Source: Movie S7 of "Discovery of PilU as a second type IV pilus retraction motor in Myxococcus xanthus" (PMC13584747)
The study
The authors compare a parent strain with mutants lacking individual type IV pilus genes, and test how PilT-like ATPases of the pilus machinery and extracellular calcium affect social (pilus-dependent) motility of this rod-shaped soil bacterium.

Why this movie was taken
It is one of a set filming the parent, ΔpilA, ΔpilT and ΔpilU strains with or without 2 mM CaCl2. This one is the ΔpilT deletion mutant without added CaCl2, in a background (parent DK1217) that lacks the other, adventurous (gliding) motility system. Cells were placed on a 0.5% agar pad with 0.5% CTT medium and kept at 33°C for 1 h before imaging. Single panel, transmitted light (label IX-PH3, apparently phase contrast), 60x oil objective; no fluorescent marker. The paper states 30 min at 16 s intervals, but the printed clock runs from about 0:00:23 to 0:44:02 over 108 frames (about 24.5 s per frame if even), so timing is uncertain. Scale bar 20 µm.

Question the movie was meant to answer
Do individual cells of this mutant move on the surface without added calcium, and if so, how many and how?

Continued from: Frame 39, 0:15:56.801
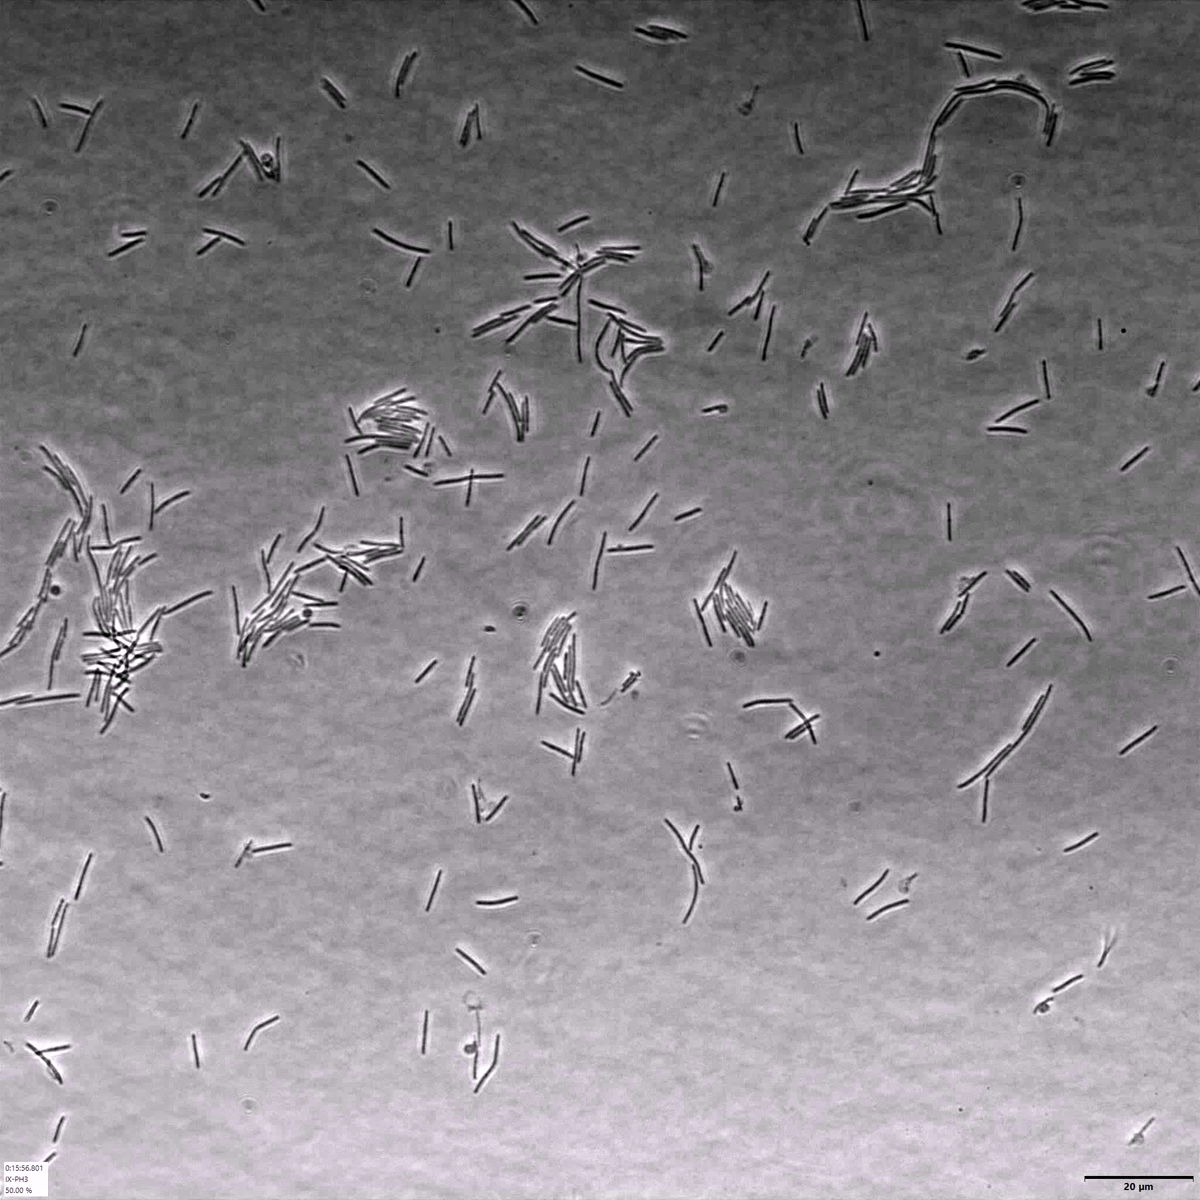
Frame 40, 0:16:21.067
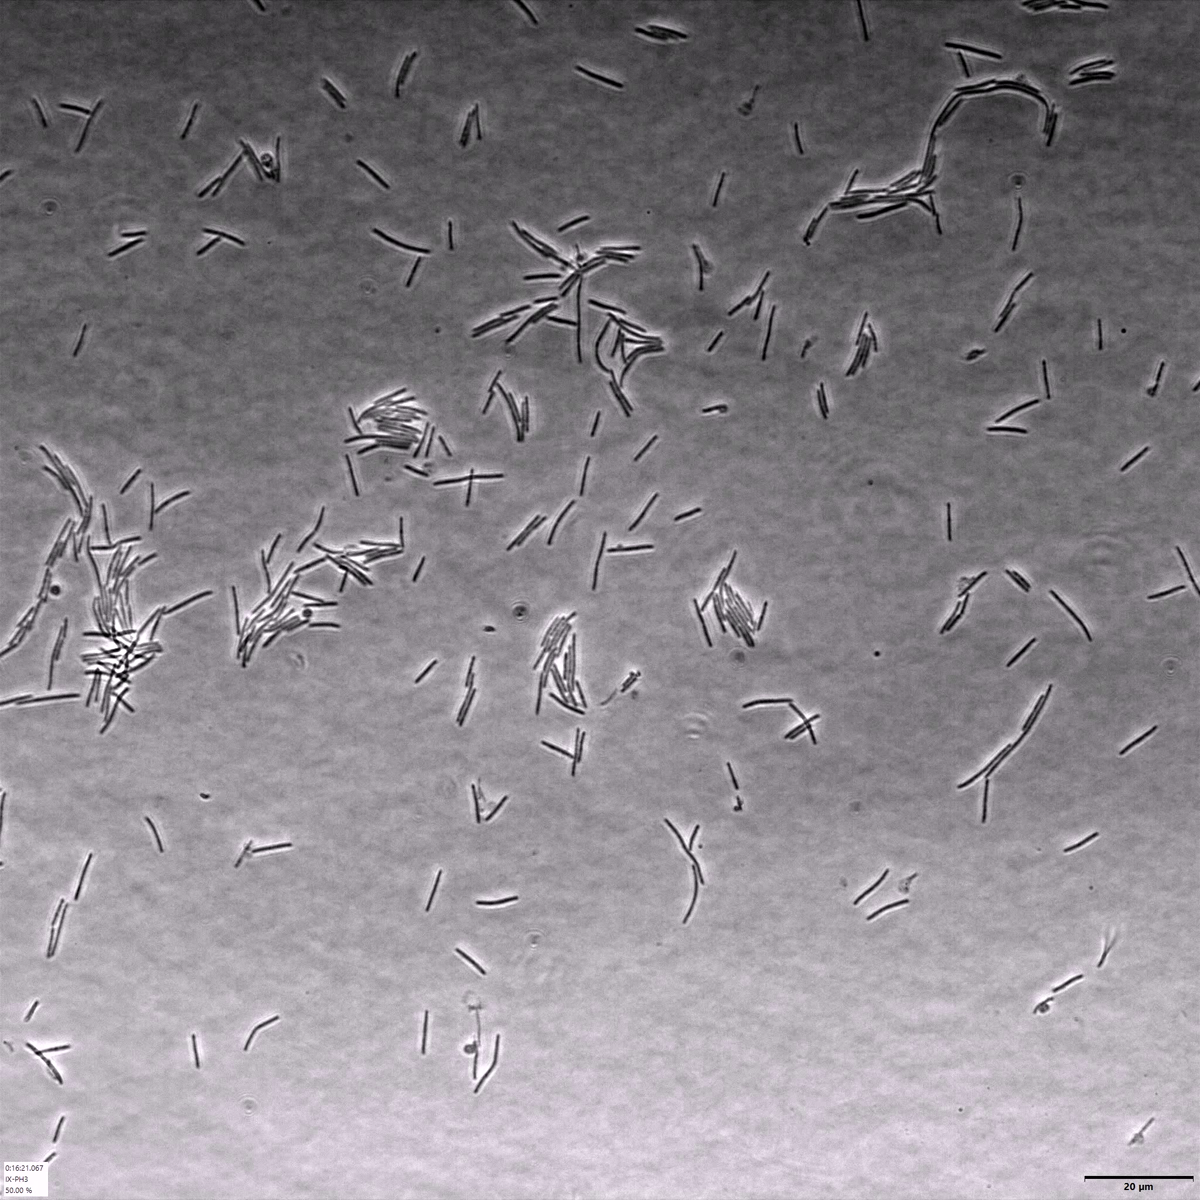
The ΔpilT cells stay where they were over these 24 seconds. Isolated rods, rafts and the curved file keep their positions and angles, and no pole visibly advances or swings. So short a step only repeats the earlier test for brief bursts, with the same negative result.

The curved and kinked rods add a small clue about what holds the cells. M. xanthus cells are flexible and elastic in other work, so a bent rod lying free would tend to straighten. Here they keep their bends, as do the arched cells in the file, so adhesion or the thin liquid film on the agar probably pins them along their length. Some kinks may instead be two daughters meeting at an angle at a division site, which this contrast cannot resolve. Pinning would raise the force a pilus needs to move a cell, so lost PilT power and strong surface adhesion could act together.

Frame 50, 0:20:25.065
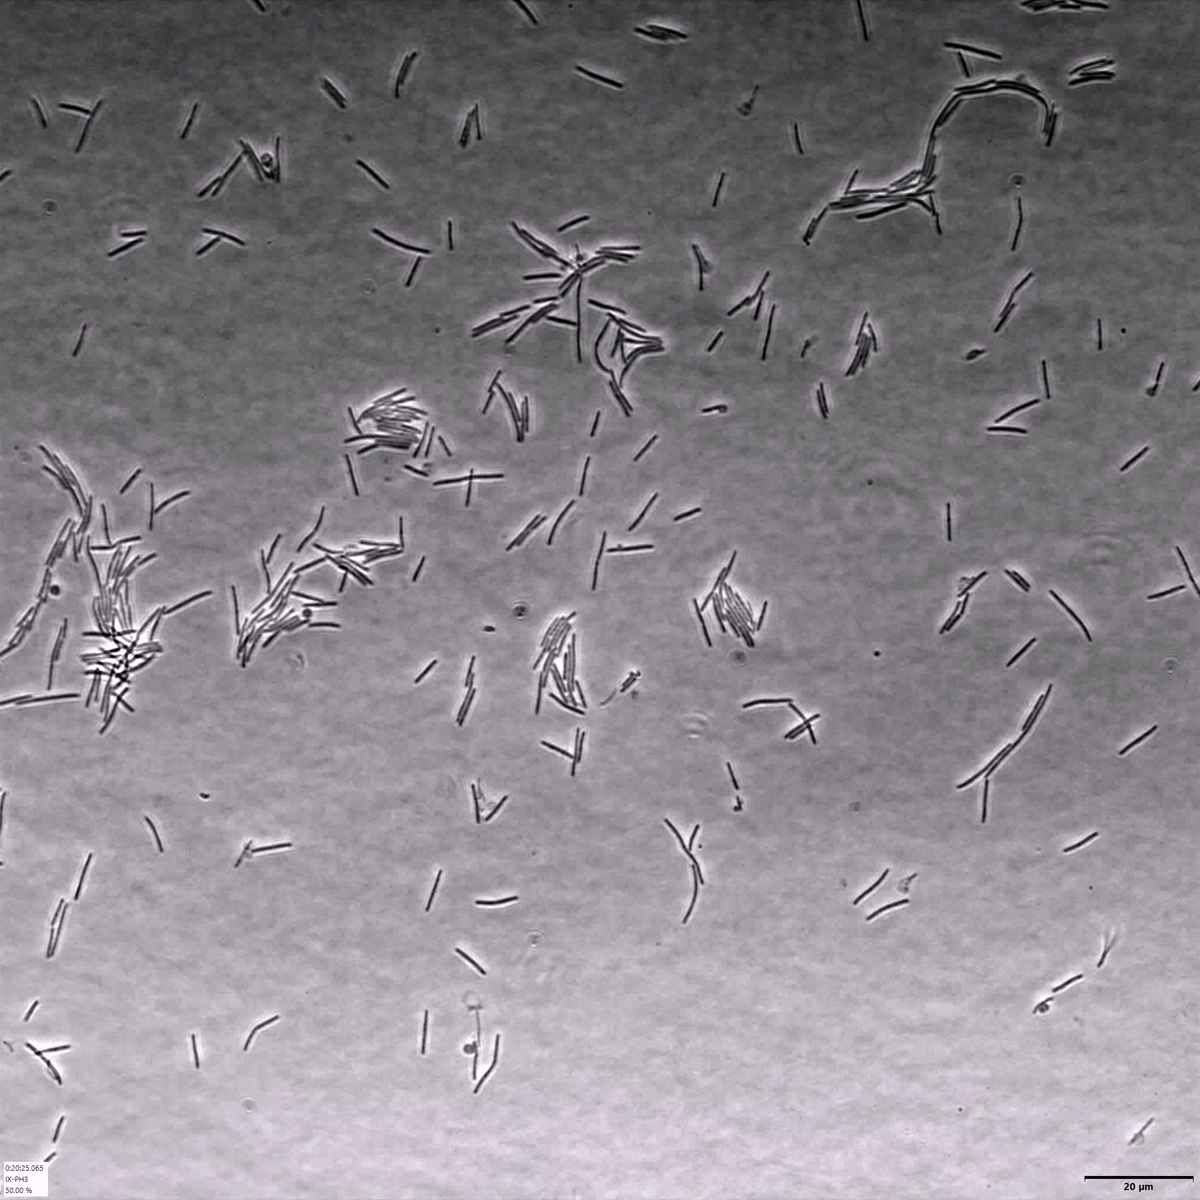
The ΔpilT cells still do not travel through four more minutes. Lone rods, rafts and the curved file keep their positions and angles, and no cell slips away and returns.

The study asks about PilT-like ATPases, and PilU, if it is made, should still be present in this mutant. M. xanthus encodes four further PilT relatives besides PilT itself [PMC6762196], yet none restores visible travel here. In *Vibrio cholerae*, PilU powers retraction only when PilT is also present [PMC6762196], and a similar dependence could apply in *Myxococcus*, though this movie cannot test it. The cells stay phase-dark, with no obvious new lysis, and lone rods are now typically about 0.2 µm longer than at the start at unchanged width. So the population is probably growing, and dead or broken cells are an unlikely reason for the stillness.

Twenty minutes of watching roughly 400 cells without one moving pole first now firmly supports a limit below one such pull per thousand cell-minutes. Poor attachment without calcium, or adhesion to the agar, remains possible.

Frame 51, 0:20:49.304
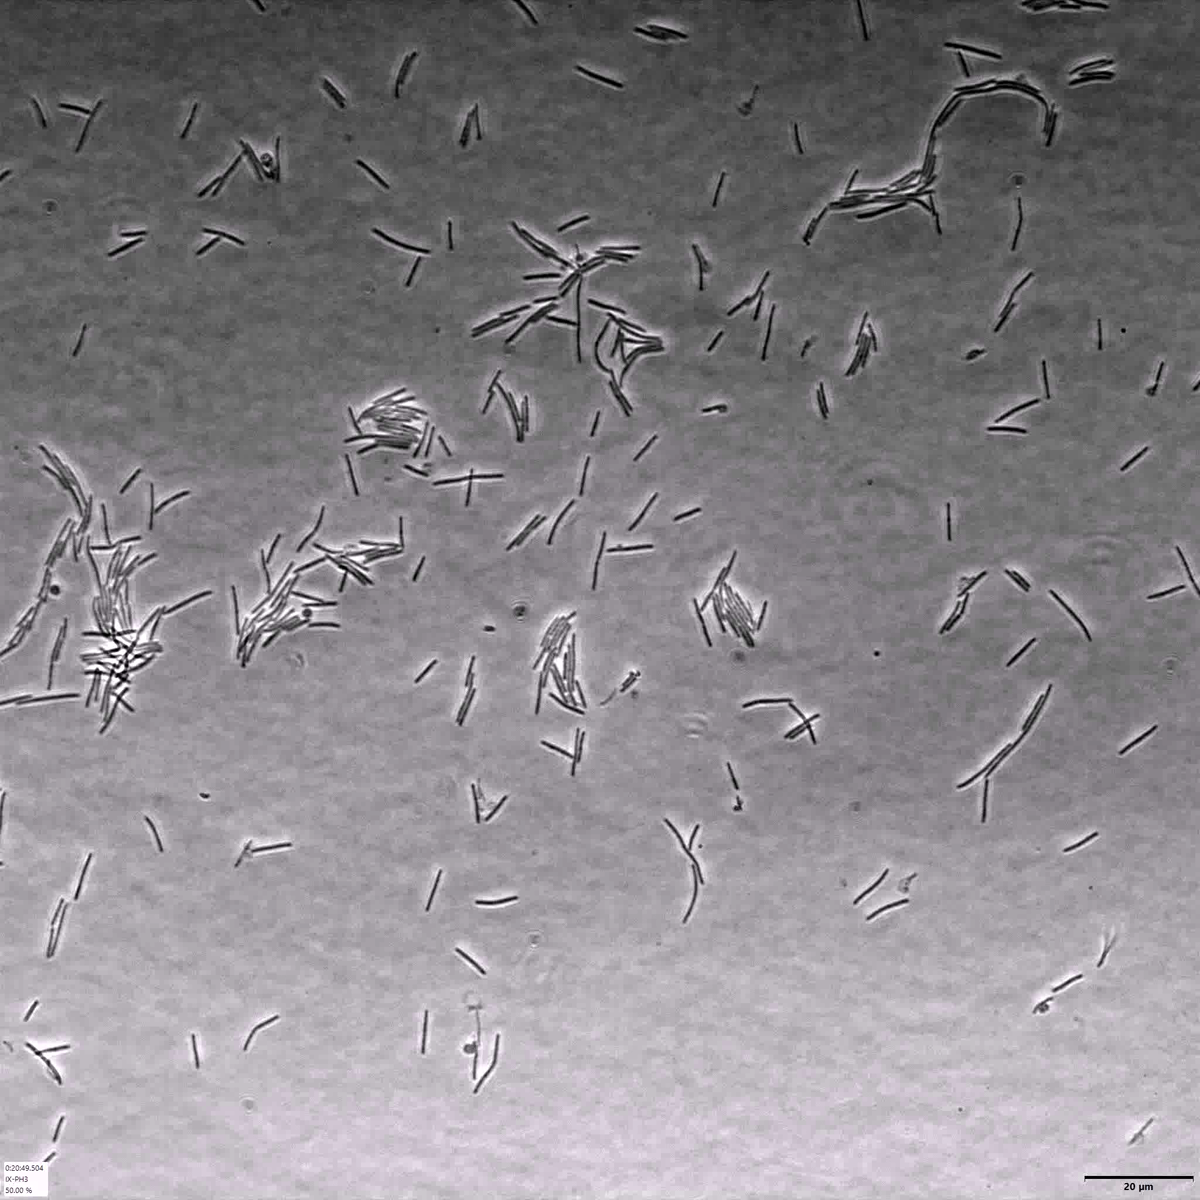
The ΔpilT cells do not move over these 24 seconds: lone rods, rafts and crossed clusters keep their positions and angles. As in the earlier short steps, this argues only against a brief, strong pull by a pilus.

Several cells meet a neighbour pole to side, in T-shaped contacts, which offers a slightly sharper test. Pili emerge from a pole, so if the touching pole is the piliated one, its pili could reach the neighbour's surface and polysaccharide directly. Retraction should then slide that pole along the neighbour or swing one of the rods, yet every such contact keeps its geometry. This fits pili that cannot retract with useful force without PilT. It is not decisive, because the touching pole may lack pili, attachment may be poor without added calcium, or the agar may hold both cells too firmly.

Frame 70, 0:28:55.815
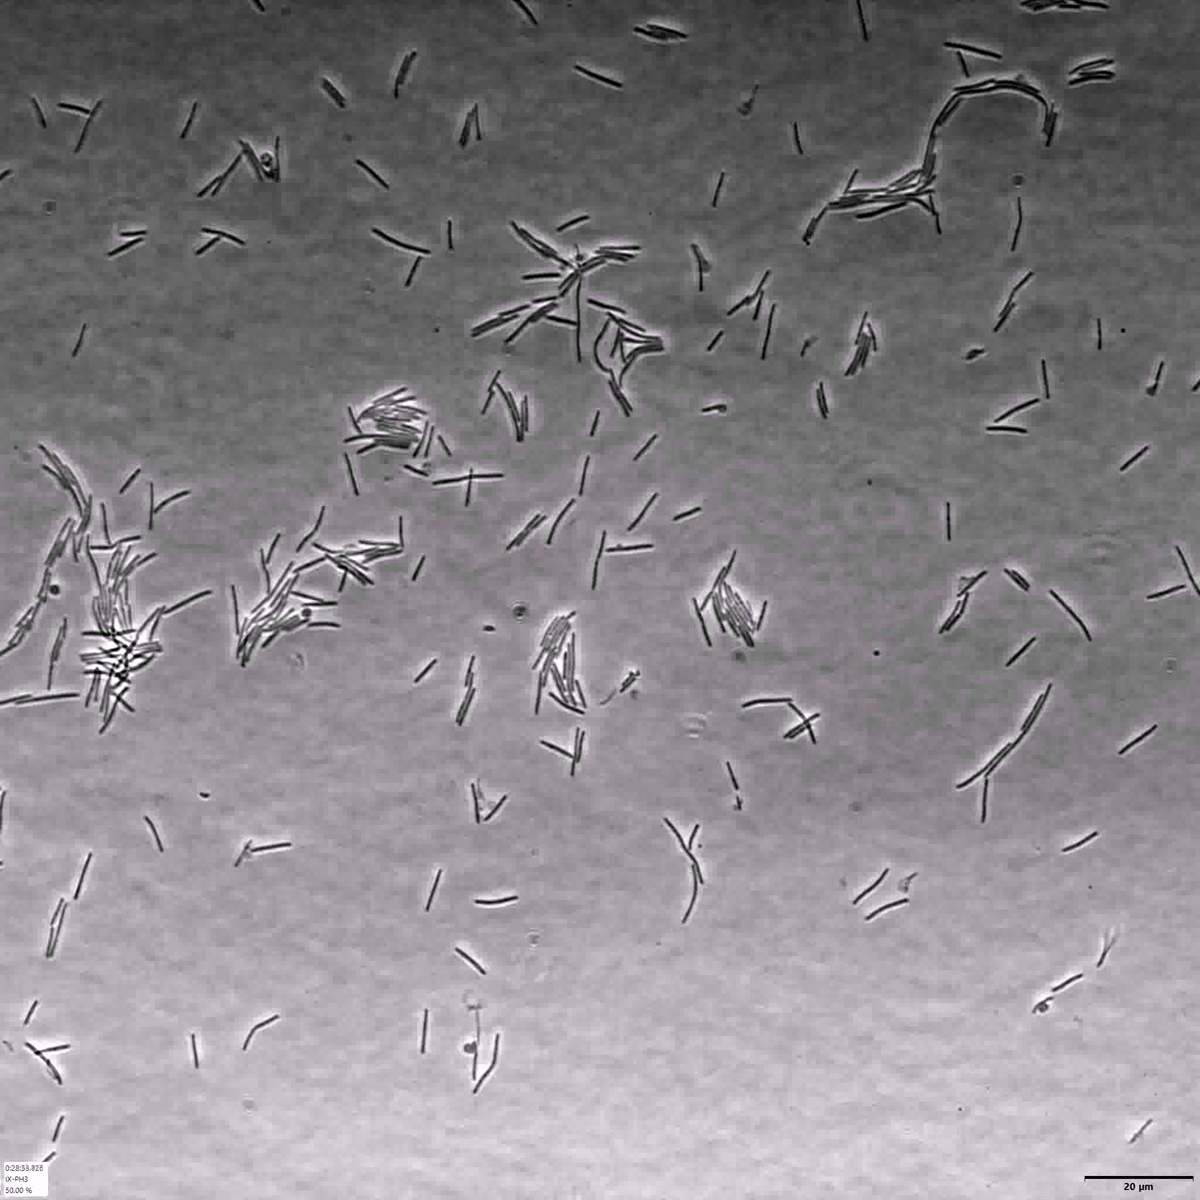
The ΔpilT cells still do not travel over eight minutes, the longest gap so far. Lone rods, rafts, crossed clusters and the curved file keep their positions and angles. A steady pull of only about 0.06 µm per minute would have shifted a pole by half a micrometre, so this tightens the limit on slow creep. The one local exception is a short rod beside the forked group, pale at one end when the movie began: that end reaches about half a micrometre further while the other pole stays fixed, so the rod looks longer rather than displaced. Probably a raised or obscured end is settling onto the agar, with growth adding a little. If PilU or spontaneous pilus disassembly generates any pull, it probably does not overcome the cells' hold on the agar.

Growth is now measurable. Lone rods are typically about 0.2 µm, or 4%, longer than at the start, without widening. A strongly bowed cell arc below the star-shaped cluster has pushed outward by about 0.25 µm, as expected if cells elongate between pinned ends. Immobile cells are therefore probably alive and growing slowly.

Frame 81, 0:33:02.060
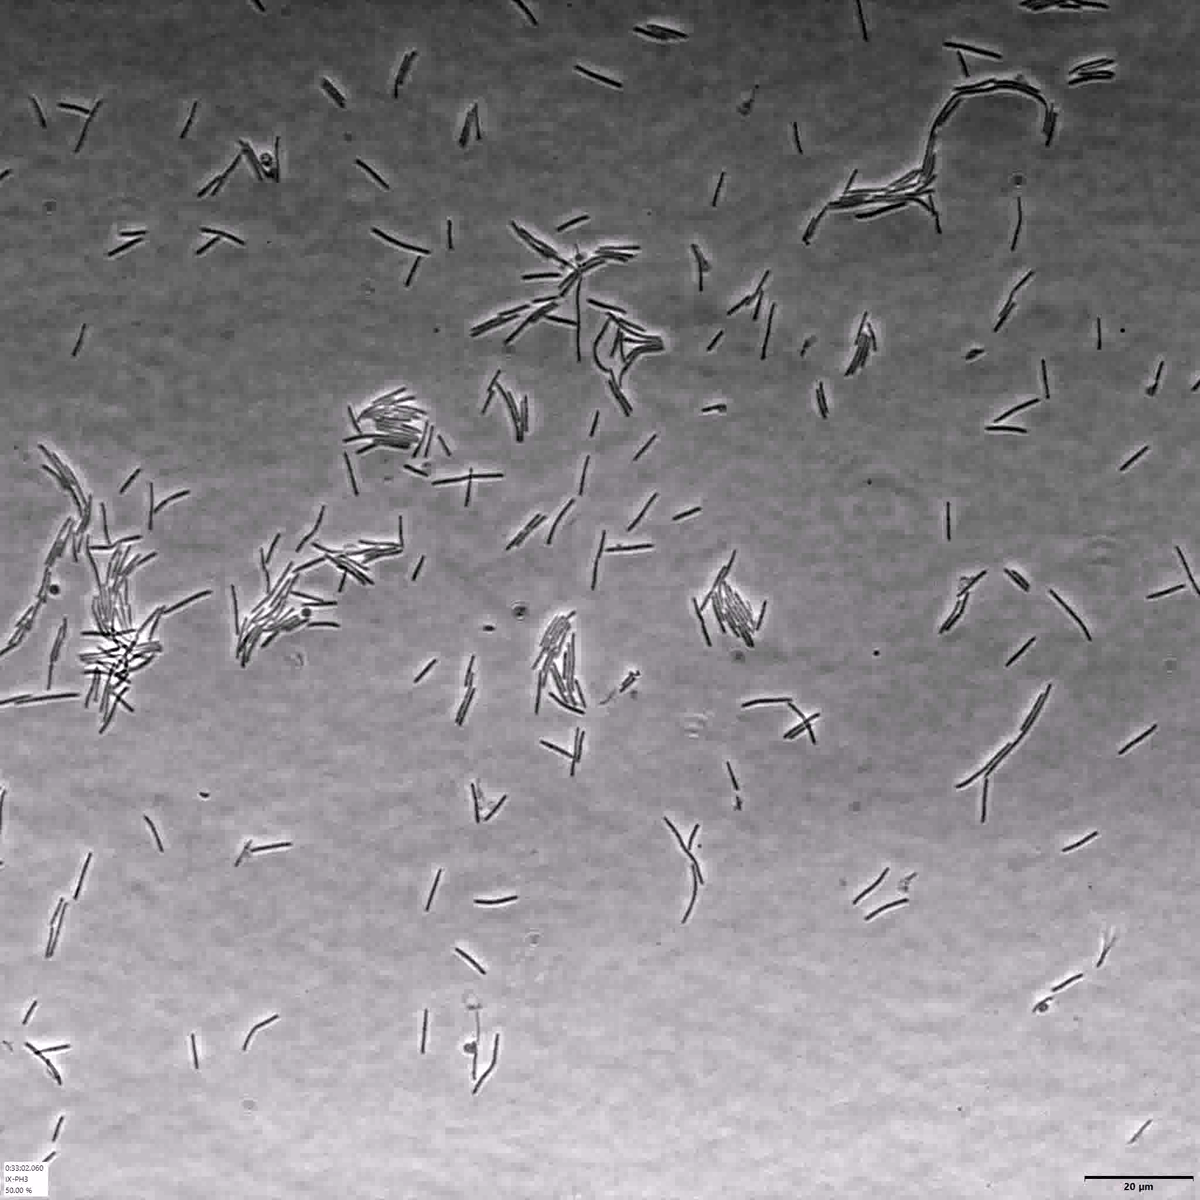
The ΔpilT cells still do not move over these four minutes. Lone rods, rafts, crossed clusters and the curved file keep their positions and angles, and no pole makes a brief advance and return, so the earlier limits on creep and rare pulls simply hold for longer.

PilB should still be able to extend pili in this mutant, but extension alone would not be expected to move a cell. A pilus is only several nanometres thick and bends easily, so it pushes poorly against a rod held by the agar, and useful work comes from pulling. Pili that extend and attach without retracting could even act as passive anchors, adding to the hold on the surface. That is a guess, because neither pilus number nor attachment can be seen here. Weak attachment without added calcium would give the same stillness.

